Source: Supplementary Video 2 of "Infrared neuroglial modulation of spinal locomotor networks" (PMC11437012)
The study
The authors deliver pulsed 1470 nm infrared light through an optical fibre to lumbar (L1-L2) spinal cord slices from CD-1 mice aged 12-19 days, and image calcium in astrocytes and neurons to test how each responds.

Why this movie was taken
It is an example recording with a single infrared train (100 pulses of 250 µs at 200 Hz, 500 ms in total). Green is GCaMP6f in astrocytes and red is jRGECO1a in neurons; both get brighter when calcium rises. One field, two-photon, single plane, ventro-medial part of the slice, acquired at about 30 Hz; playback is accelerated 2x. In the protocol the infrared starts 10 s after recording begins; no clock or stimulus mark is seen in the frames supplied, and the beam position is not marked. Scale bar 100 µm. The label points to an energy density of 0.58 J/cm2, but it is unsure whether this file is that recording or the paper's other movie, taken at 0.72 J/cm2.

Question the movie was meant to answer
Does fluorescence in astrocytes and neurons change after one infrared train, and if so where, when and for how long?

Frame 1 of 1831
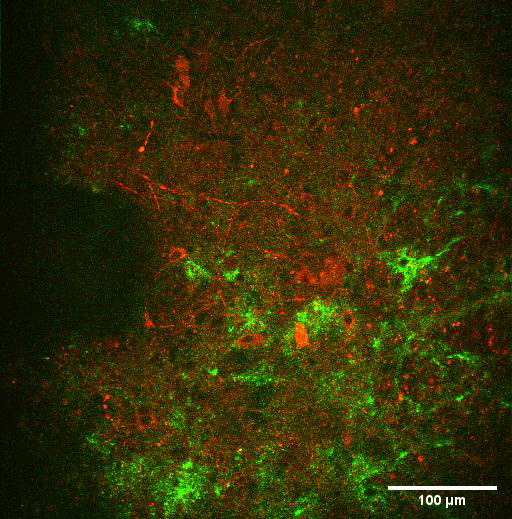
This is the ventro-medial lumbar cord, where neurons of the circuits that drive walking sit among astrocytes whose fine processes wrap their cell bodies and synapses. In neurons, firing opens voltage-gated channels and calcium enters within milliseconds. Astrocytes barely spike electrically; their calcium comes largely from internal stores and membrane channels, usually rises over seconds, and in other work has been linked to release of signals such as ATP, which can be converted to adenosine that damps locomotor networks. Water absorbs 1470 nm light strongly, so the train should warm the tissue briefly; the experiment asks which cell type turns that into a calcium signal.

By the protocol, this frame precedes the infrared, so it gives the resting state. jRGECO1a outlines several neuronal somata as rings around dark nuclei, plus thin neurites; one soma is filled throughout, perhaps from strong expression, higher calcium or poor health. GCaMP6f marks bushy astrocyte territories abutting some of these neurons, and one star-shaped astrocyte with distinct branches. The unlabelled notch at the tissue's edge could be a fissure, a slice border or the fibre's shadow. A single frame cannot separate resting calcium from sensor expression, so the brighter cells are not necessarily more active.

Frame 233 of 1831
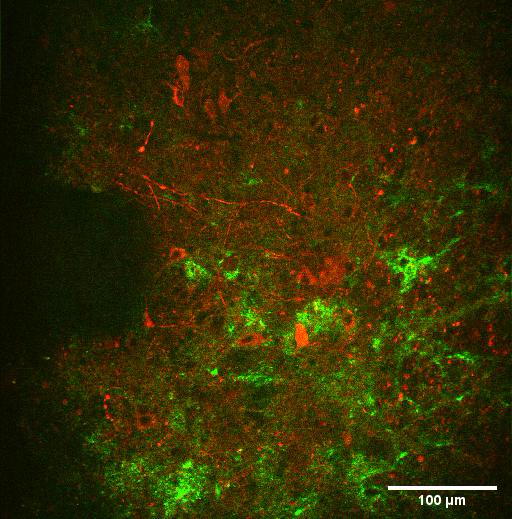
Neurons are at rest, while two small astrocyte profiles have just shown brief calcium events of their own. At about 30 Hz this frame falls near 8 s, before the infrared expected at 10 s, so these events are spontaneous. Around 6 s, GCaMP6f rises by roughly 70% in part of the small astrocyte beside the long neurite and in a fine profile about 110 µm deeper in the tissue, then returns within two to three seconds. Their surroundings stay in place and nothing lights up between them, so these look like local events and not a wave. Any infrared response has to be told apart from this background.

The star-shaped astrocyte and the bushy territories hold steady to about 1%, as does jRGECO1a in the neuronal somata and the long neurite. Successive frames appear to be averaged over a little more than a second, so isolated spikes would be diluted and cannot be excluded. The filled soma stays bright throughout; strong expression or persistently raised calcium, perhaps in a damaged cell, remains possible.

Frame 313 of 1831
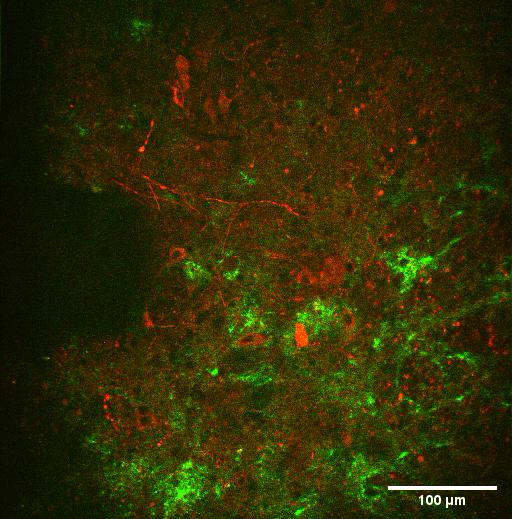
The infrared is now heating the tissue, and neither cell type has yet mounted a calcium response. jRGECO1a has fallen by about 6% across the field and GCaMP6f by about 3%, after a baseline steady to well under 1%, so this is no ordinary flicker. The loss reaches 11-14% in neurons near the notch and the filled soma, but only about 6% in somata far from it, which suggests where the slice is heated most. Similar rapid dips during infrared trains have been put down to warming of the indicator and thermal lensing in water, and occur even in dead animals (PMC11125280), so the fall need not mean that neuronal calcium dropped.

Because the frames seem to be averaged over about 1.4 s, this one, near 10.4 s, already contains the start of the train; the train itself probably begins close to 10.7 s. No astrocyte brightens, and no neuron flashes. A small neuronal calcium rise could be hidden under the dimming, while astrocyte store release, often slower, could still follow.

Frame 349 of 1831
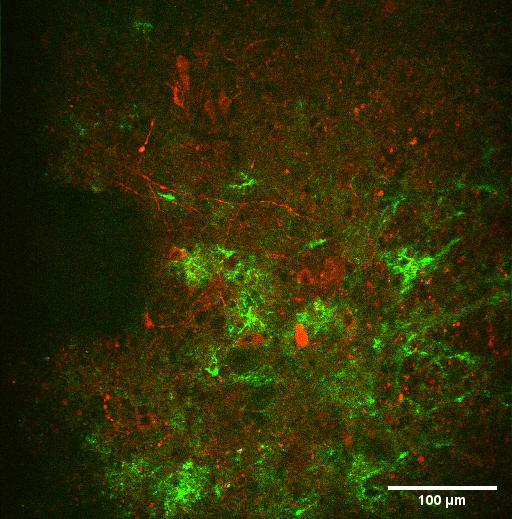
Astrocytes around the notch are mounting a calcium response within a few tenths of a second of the end of the train. The tissue-wide dimming has bottomed near 11.3 s and, allowing for the averaging, lasted about 0.5 s, so the train probably ran from about 10.7 to 11.2 s. By this frame, near 11.6 s, GCaMP6f is roughly 30% above rest in the bushy territory beside the ring-like soma and in the upper part of its deeper neighbour. The small astrocyte by the long neurite, the triangular cell and several elongated profiles rise by about 25-60%. They brighten within fixed outlines while neurons outside this region keep their structure, so calcium explains this far better than tissue movement.

Heat-triggered store release is plausible, since infrared can act through IP3 signalling in glia (work cited in PMC8105372); calcium-permeable channels could also contribute. The star-shaped astrocyte has not yet risen.

jRGECO1a in the ring-like soma and the neurites beside it is already back at its resting level while other neurons remain about 15% dimmed. Neurons in this patch have therefore probably begun to take up calcium too.

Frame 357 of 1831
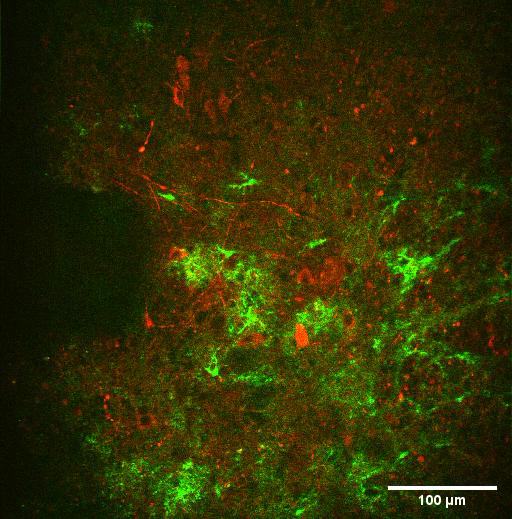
Astrocytes and neurons in the patch beside the notch are now gaining calcium together and fast. In the quarter second to about 11.9 s, GCaMP6f climbs from about 34% to 54% above rest in the territory beside the ring-like soma and to nearly 50% in the upper part of its deeper neighbour. Fine processes fill in between the brighter branches; having much membrane and little volume, they could load quickly through channels or small stores, which one plane cannot tell apart. The small astrocyte, the triangular cell and the elongated profiles also keep rising within fixed outlines, and profiles deeper in the tissue are starting to join.

jRGECO1a in the ring-like soma and in the neurites between the two bushy astrocytes now stands about 15% above rest, whereas the filled soma, its neighbour and the long neurite are still climbing back from the heat dimming. The clearer ring in the soma beside the filled one is thus recovery of brightness. The gain in the patch is far larger where neurites run than any GCaMP6f gain there, so it is not leakage of the astrocyte signal. A neuronal calcium rise without an obvious burst fits best.

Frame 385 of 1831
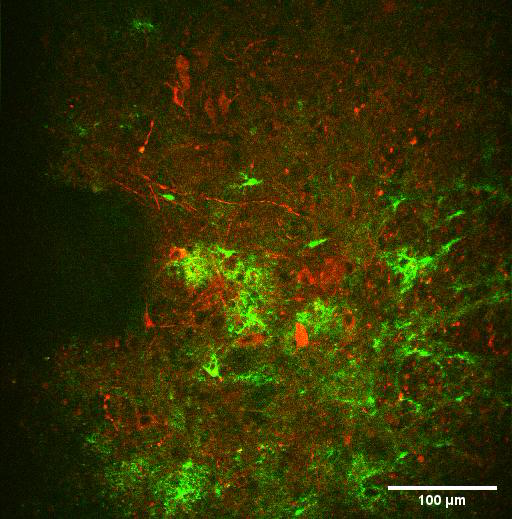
Two kinds of astrocyte response are now separating, about a second and a half after the train (near 12.8 s). The bushy territories by the notch keep climbing, with GCaMP6f about 70% above rest. The small astrocyte by the long neurite, the triangular cell and one elongated profile are near their peaks, 50-90% above rest, while another elongated profile close to the notch has nearly faded. The star-shaped astrocyte gains about 8%.

The response also spreads: most profiles within about 140 µm of the patch were rising by 11.2-11.9 s, but those some 200 µm away reach half their rise only after about 12.4 s. That order suggests outward signalling at tens of micrometres per second, although weaker heating with a longer latency would look similar. The profiles brighten without moving, so a passage through focus is unlikely.

Most other neurons are back at their resting jRGECO1a, but the ring-like soma is about 30% above rest and its dim nucleus is brightening. Neurites between the bushy astrocytes are 25% above rest. This neuronal rise is confined to the patch where astrocytes respond most.

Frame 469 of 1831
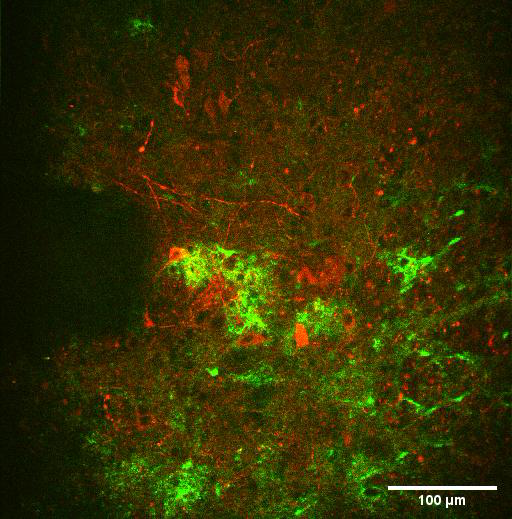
The small astrocytes have recovered while the bushy ones have not, about four seconds after the train (near 15.6 s). The small astrocyte by the long neurite and the triangular cell are back within about 5% of rest, and the elongated profiles are close behind. Astrocytes more than 230 µm away rose later, around 13.6-14.2 s, and are now subsiding. In the paper's other recording of this same field, the same profiles light up and fade on a very similar time course, so these are most likely calcium transients that the cells clear by pumping calcium back into stores and out.

The bushy territories instead keep climbing, GCaMP6f reaching about 80-90% above rest. In the other recording these territories also responded but recovered within seconds, so here something has prevented clearance.

In neurons, jRGECO1a in the ring-like soma is about 60% above rest, and its process along the notch and the neighbouring neurites brighten where they already lay. Its nucleus has roughly tripled in brightness while the cell's outline holds. Sustained neuronal calcium loading explains this better than a change of focus, because structures outside the patch look as they did before the train.

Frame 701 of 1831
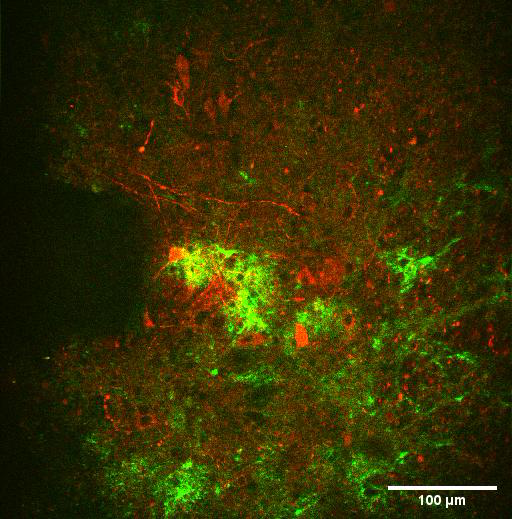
Astrocytes and neurons in one patch beside the notch are failing to restore low calcium, some 12 seconds after the train (about 23.4 s). GCaMP6f in both bushy territories has about doubled, and jRGECO1a in the ring-like soma is about 75% and in the nearby neurites 55% above rest. The indicators' own decay is far too quick to hold such levels, so entry or release probably continues, or pumps and membranes have been damaged.

The ring-like neuron's nucleus has now filled almost to the brightness of its cytoplasm, while the outline of the cell stays put. In other slices, injured calcium-loaded neurons let a cytosolic indicator into the nucleus and look filled in this way (PMC11232372), so injury is a serious possibility, though out-of-plane signal could also veil the nucleus.

Focal drift is a poor explanation for the whole patch, because neurons and neurites just outside it keep the same detail as before the train. Local swelling of the heated patch could still bring some extra processes into view. The star-shaped astrocyte and the territory beside the filled soma are at their resting levels.

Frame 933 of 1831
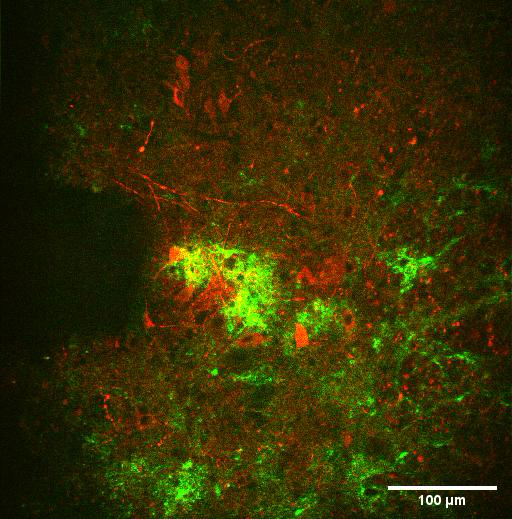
The deeper bushy astrocyte is still accumulating calcium signal, about 31 s in and some 20 s after the train. GCaMP6f in its upper part reaches about 135% above rest, while its neighbour at the notch is levelling off at about 110%. The gain builds in place: the centre of the patch does not move and its edge barely advances, so calcium is not travelling outward as a wave. Unlabelled gaps within the territory, probably cell bodies, stand out as the processes around them brighten.

Neurons in the same patch follow. jRGECO1a in the neurites reaches about 65% above rest, and a broad neuronal profile that was barely visible before the train is now nearly twice as bright. The ring-like soma holds steady, near the top of the display range, so a further rise there could not be seen.

A cell that cannot pump calcium down for 20 s is more likely overloaded than signalling. Tissue outside the patch, including the distant star-shaped astrocyte, stays near its resting level. Local swelling may add some signal, but drift of the whole plane is excluded by the stable surroundings.

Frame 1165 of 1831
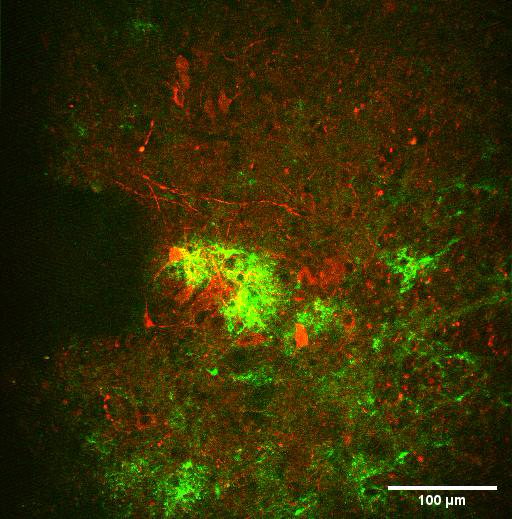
The calcium signal in the damaged-looking patch is approaching a ceiling, about 38.8 s in and some 28 seconds after the train. GCaMP6f in the deeper bushy astrocyte gains only a little more, to about 150% above rest in its upper part, and its neighbour stays near 115%. Neither oscillates or recovers. Part of the brightest area now reaches the top of the display range, so some further rise could be missed.

The ring-like soma stays filled, and the neurites beside it hold at about 65% above rest. A small neuron at the corner of the notch, roughly 70 µm from the centre of the patch, now begins to brighten, with jRGECO1a about 13% above rest after sitting at baseline since the heat passed. This could be late calcium loading spreading to a neighbour, for example through released transmitter or ions, or a small local change of focus; a single plane cannot settle it.

The filled soma and the territory beside it, only tens of micrometres away, show no lasting change.

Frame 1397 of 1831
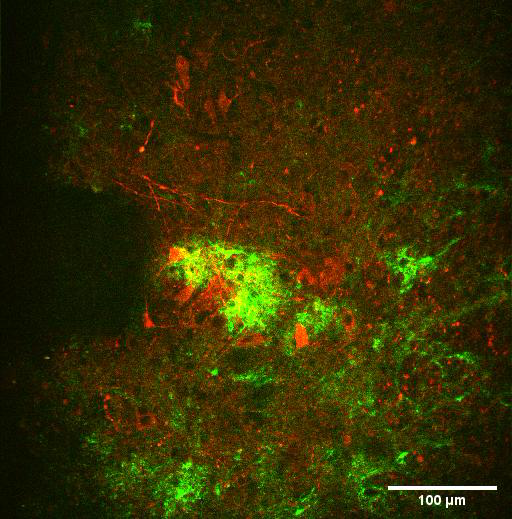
Calcium signal in the bushy astrocytes has settled at a plateau, about 46.5 s in and some 36 seconds after the train. GCaMP6f in both territories changes by only a few percent in this stretch and their area stays constant, without wave, oscillation or recovery. A level that neither falls nor spreads suggests that the cells in this patch have lost control of calcium, or that the indicator and display are near their limit; some pixels are saturated.

Neurons in the patch remain loaded. The ring-like soma stays filled, the neurites stay nearly 70% above rest, and the broad profile beside them brightens further. The small neuron at the corner of the notch continues its slow rise, to about 20% above rest.

Outside the patch, the long neurite, the filled soma and the soma beside it hold their resting jRGECO1a and keep their detail, so the persistence is local to the patch. No synchronous neuronal firing appears, although brief spikes would be blurred by the averaging.

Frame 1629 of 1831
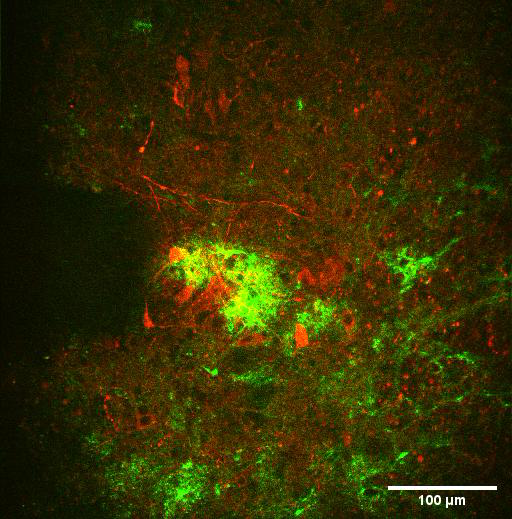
The bushy astrocytes still show no return to baseline by about 54 s, some 43 seconds after the train, and jRGECO1a stays raised in the ring-like soma and the neurites beside it. The small neuron at the corner of the notch has crept up to about 30% above rest. With the surroundings nearly unchanged, lasting calcium overload in this patch remains the best reading.

Astrocytes elsewhere still show ordinary small events. A short branch of the triangular cell brightens over several seconds, peaking just before this frame; its neighbours hold still, so a local calcium event is likelier than focal change. One small astrocytic profile, roughly 10 µm long and well beyond the long neurite on the side away from the bushy territories, begins to brighten at about 53.5 s and is some 60% above its earlier level within a second. Its steep onset in stable tissue fits a local calcium event, probably spontaneous, as astrocytes in this slice also showed before the train. So late, nothing ties it to the infrared.

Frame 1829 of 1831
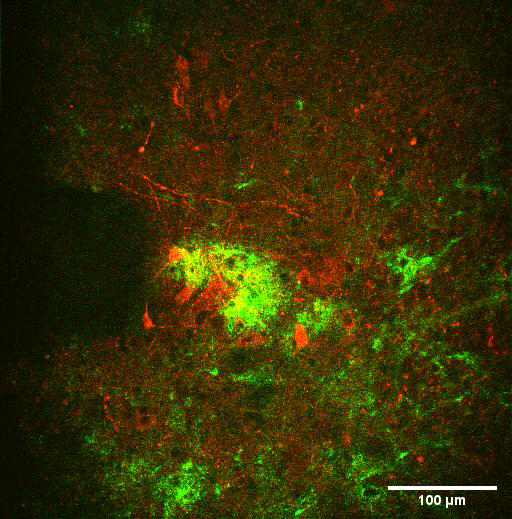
Two fine astrocyte profiles signal separately while the patch by the notch stays loaded, about 61 s in and 50 s after the train. The small profile well beyond the long neurite more than doubles its GCaMP6f by about 56 s, then fades over the next few seconds while its surroundings stay in place, as expected of a local calcium transient. As it fades, a short process of the small astrocyte beside the long neurite lights up over about a second or two. Nothing brightens between them, so a spreading wave is unlikely. That same small astrocyte was also active before the infrared, so both events are probably spontaneous and show that astrocytes outside the patch still signal normally.

The bushy territories end at about twice their resting GCaMP6f, with a final dip of only 1% as the last frames average fewer images. jRGECO1a remains about 70% above rest in the ring-like soma and the neurites beside it, and about 30% in the small neuron at the notch. Neither cell type in the patch recovers, whereas the transient responses outside it ended within seconds.

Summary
In this ventro-medial lumbar cord, astrocyte processes surround locomotor-region neurons. Water turns the infrared into brief heat, which dims both indicators across the field for about half a second from near 10.7 s and so marks the train. Before it, neurons were steady and small astrocytes showed a few spontaneous events.

Astrocytes then responded in two ways. Small and elongated astrocytes rose within about a second, later ones farther out, and recovered within a few seconds; these behave as calcium transients. In a patch roughly 90-100 µm wide by the notch, GCaMP6f climbed at once, about doubled, levelled off after 31-39 s and never recovered by 61 s. Neurons in the same patch also gained jRGECO1a within a second, to about 70% above rest, and one neuron's nucleus filled in. Structures outside the patch kept their detail, so focal drift does not explain this. Sustained calcium loading, probably from thermal injury, is the likeliest reading.

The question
Fluorescence changes in both cell types. Astrocyte GCaMP6f rises from about 11.3 s, first near the notch and later, by 12.4-14 s, more than 200 µm away (frames 349, 385, 469); outside the patch it ends within seconds, and inside it lasts to the end (frames 1165, 1829). Neuronal jRGECO1a shows no visible burst but rises in the patch from frames 349-357 and stays up. The paper's other recording of this same field shows astrocyte transients that fully recover and no lasting neuronal gain. The pattern here therefore fits the paper's description of its 0.72 J/cm2 damage example better than the propagating 0.58 J/cm2 one, despite the file label. The averaging of frames over about 1.4 s blurs onsets and hides spikes, and no viability dye confirms injury.

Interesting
The lasting change stops short of the filled soma and the territory beside it, although heat dims that area about as much as the patch. Heating within the plane alone therefore does not set the boundary; depth, cell sensitivity or membrane damage might. I am sure of the pattern, not its cause. Temperature mapping in depth and a viability dye would help.

The once ring-like neuron's nucleus fills within about 10 s while its outline stays fixed. In other slices such filling marks injured, calcium-loaded neurons (PMC11232372); local swelling or out-of-plane signal could mimic it. Volumetric imaging with a calcium-insensitive marker would test this.

Astrocyte onsets come later with distance, at tens of micrometres per second. I moderately favour spread between cells over slower responses to weaker heat. Blocking purinergic receptors or gap junctions would separate these, and blocking IP3 receptors would test the role of stores.

